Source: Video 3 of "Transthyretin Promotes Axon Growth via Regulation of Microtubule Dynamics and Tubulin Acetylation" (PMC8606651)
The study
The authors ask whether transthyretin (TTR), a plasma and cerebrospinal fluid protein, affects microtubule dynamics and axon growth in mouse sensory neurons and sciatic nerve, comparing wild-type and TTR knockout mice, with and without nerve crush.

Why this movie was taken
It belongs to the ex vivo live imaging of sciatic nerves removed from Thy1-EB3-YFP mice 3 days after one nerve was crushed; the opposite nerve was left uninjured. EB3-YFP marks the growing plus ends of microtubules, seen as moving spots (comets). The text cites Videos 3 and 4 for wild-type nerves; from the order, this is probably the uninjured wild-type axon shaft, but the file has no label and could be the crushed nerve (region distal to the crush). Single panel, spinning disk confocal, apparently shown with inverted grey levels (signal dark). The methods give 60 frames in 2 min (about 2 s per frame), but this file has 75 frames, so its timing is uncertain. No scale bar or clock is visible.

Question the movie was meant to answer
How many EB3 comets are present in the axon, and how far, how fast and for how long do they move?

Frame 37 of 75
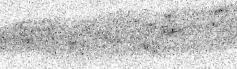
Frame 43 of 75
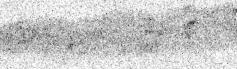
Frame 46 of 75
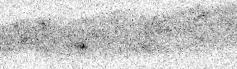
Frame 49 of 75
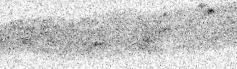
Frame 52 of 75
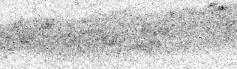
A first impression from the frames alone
Three growth runs appear in succession at nearly the same place. A faint run around frames 37-39, a stronger one from about frame 43 and another from about frame 54 are first clear within a short axial distance of each other. The later two both build strong caps there, but their paths then diverge: one goes deeper and the other follows the axon edge. A shared start with different paths favours a local site of nucleation or rescue over one microtubule repeatedly regrowing. The notes mention the same margin but not a possible repeating hotspot. Entry into a narrow focal slab at this place could look the same.

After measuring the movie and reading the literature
Two microtubules start growing at one spot
In one mouse nerve axon, two of the three microtubules named began growing about 11 frames apart from practically the same spot, while the third was only passing through; a single pair this close is about what chance would give.

The claim was that three growth runs begin one after another at nearly the same place near the lower edge of an axon, pointing to a nucleation or rescue site. Its decisive test, whether starts cluster beyond chance, came out against it, and the tests of mechanism (depth stacks, labels) cannot be run on this movie.

Two of the three starts hold. The axon slides leftward at 0.33 px/frame. One comet becomes visible at frames 41-42, stands at x 71-72 for about three frames while brightening, then grows away; another appears at x 69 in frame 54 and moves immediately. After drift correction they start 1-2 px apart. The first is still visible 40 px ahead when the second appears, so these are two microtubules, and their paths separate.

The third does not hold. The faint run at frames 37-39 was already growing at frame 34, 17 px to the rear, and probably earlier. It passes through and disappears 8-9 px beyond. The next comet could be the same microtubule rescued after retreat, which EB3 cannot show.

Among 23 starts, after repairing fragmented tracks, one pair was this tight; chance gives at least one in 23-33% of trials. Equally tight pairs occur in 3 of 3 other nerve movies at rates not above chance, although observed counts lie slightly above the chance mean in all four. The crushed wild-type nerve's excess at a wider tolerance (14 pairs against 7.5) weakened with local jitter. The test finds planted four-start sites nearly always, three-start sites 59% of the time, two-start sites not at all. It therefore argues against a strong hotspot here but cannot judge a weak one. A two-frame flash at frames 72-73 falls at the same drift-corrected place, but was noticed afterwards and never becomes a run.

Entry into the focal plane is unlikely for the first comet, which waits and is narrow from the start. For the second it stays open: no signal precedes it, but that test is weak, and it is slightly wider across the axis at first.

I commit to two ordinary starts close together by chance (about 60%), a reused site about 25%, focal entry about 15%. Cause is untested.

The paper uses this axon as its uninjured wild-type example; the Fig. 2D kymograph shows the two stacked traces. It counts traces and raises nucleation or rescue for TTR loss, but the parts read map no start sites. The nearest opened work shows comets initiating from fixed puncta in fly dendrites.

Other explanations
1. A real local nucleation or rescue site used at least twice: about 25%. For: drift-corrected coincidence, standing start of run 2, the flash, a moderately bright fixed patch there (93rd percentile of local background). Against: run 1 passes through; pair count and tightness match chance.
2. Entry into the focal slab at a fixed place: about 15%. For: single plane; run 3 is bright and moving at once, and its cross-axis width is slightly larger at its start (1.6 against 1.4 px). Against: run 2 waits before moving and is narrower, not broader, at its start. Not excluded for run 3: needs a z-stack, which does not exist here.
3. Separate question of origin: run 2 may be run 1's microtubule rescued after a short shrinkage (run 1 lost at x=80, frame 39; run 2 begins 8-9 px back at frames 41-42), about 30% for that link alone, compatible with chance or with rival 1. EB3 does not show shrinkage.
4. One microtubule regrowing each time: excluded for runs 2 and 3 (they coexist), open for runs 1 and 2.
5. Noise, bleaching, spliced frames: frame means 51.5-56.1, frame differences 23-24, no repeats.

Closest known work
Nearest opened: PMC7067398 (passages). In fly dendrites EB1 comets initiate from Rab5/Wnt-protein puncta at branch points, a recurrent marked start site; it also warns that new comets can be rescues. Differs: species, dendrite, labelled site. Left as new here: only an unmarked pair in an adult mouse axon shaft, not separable from chance.
PMC4947180 (opened, passages): gamma-tubulin loss lowers EB3 comet density in axons, so local axonal nucleation is known; no recurrent site in the passages read.
PMC7280784 (opened, passages): rescue and regrowth at repaired lattice in vitro; not axons.
PMC5397401 (opened, passages): EB3 comets in zebrafish sensory axons; no start hotspots in the passages read.
PMC12876149 (opened by keyword): adult DRG comets; no relevant passage found.
PMC11703082 (abstract only): dendrite nucleation sites.
From memory, not found by search: nucleation at presynaptic boutons; a lead only.

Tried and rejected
Whole-image phase correlation missed the axial drift because edges dominate; replaced by block correlation. Video 4's apparent clustering (p=0.02) weakened under local jitter. The incoming-path test is weak: its control, run 1, reached only p about 0.05-0.10 where the path is visible. Run 3 was split by the tracker into three starts (54, 59, 64); the corrected test gave the same answer. A "standing start" as a general feature was rejected: 28% of main-movie starts had signal at the spot beforehand, the same share as on the incoming path. Not possible here: z-stack, gamma-tubulin, CLASP or organelle label, longer recording.

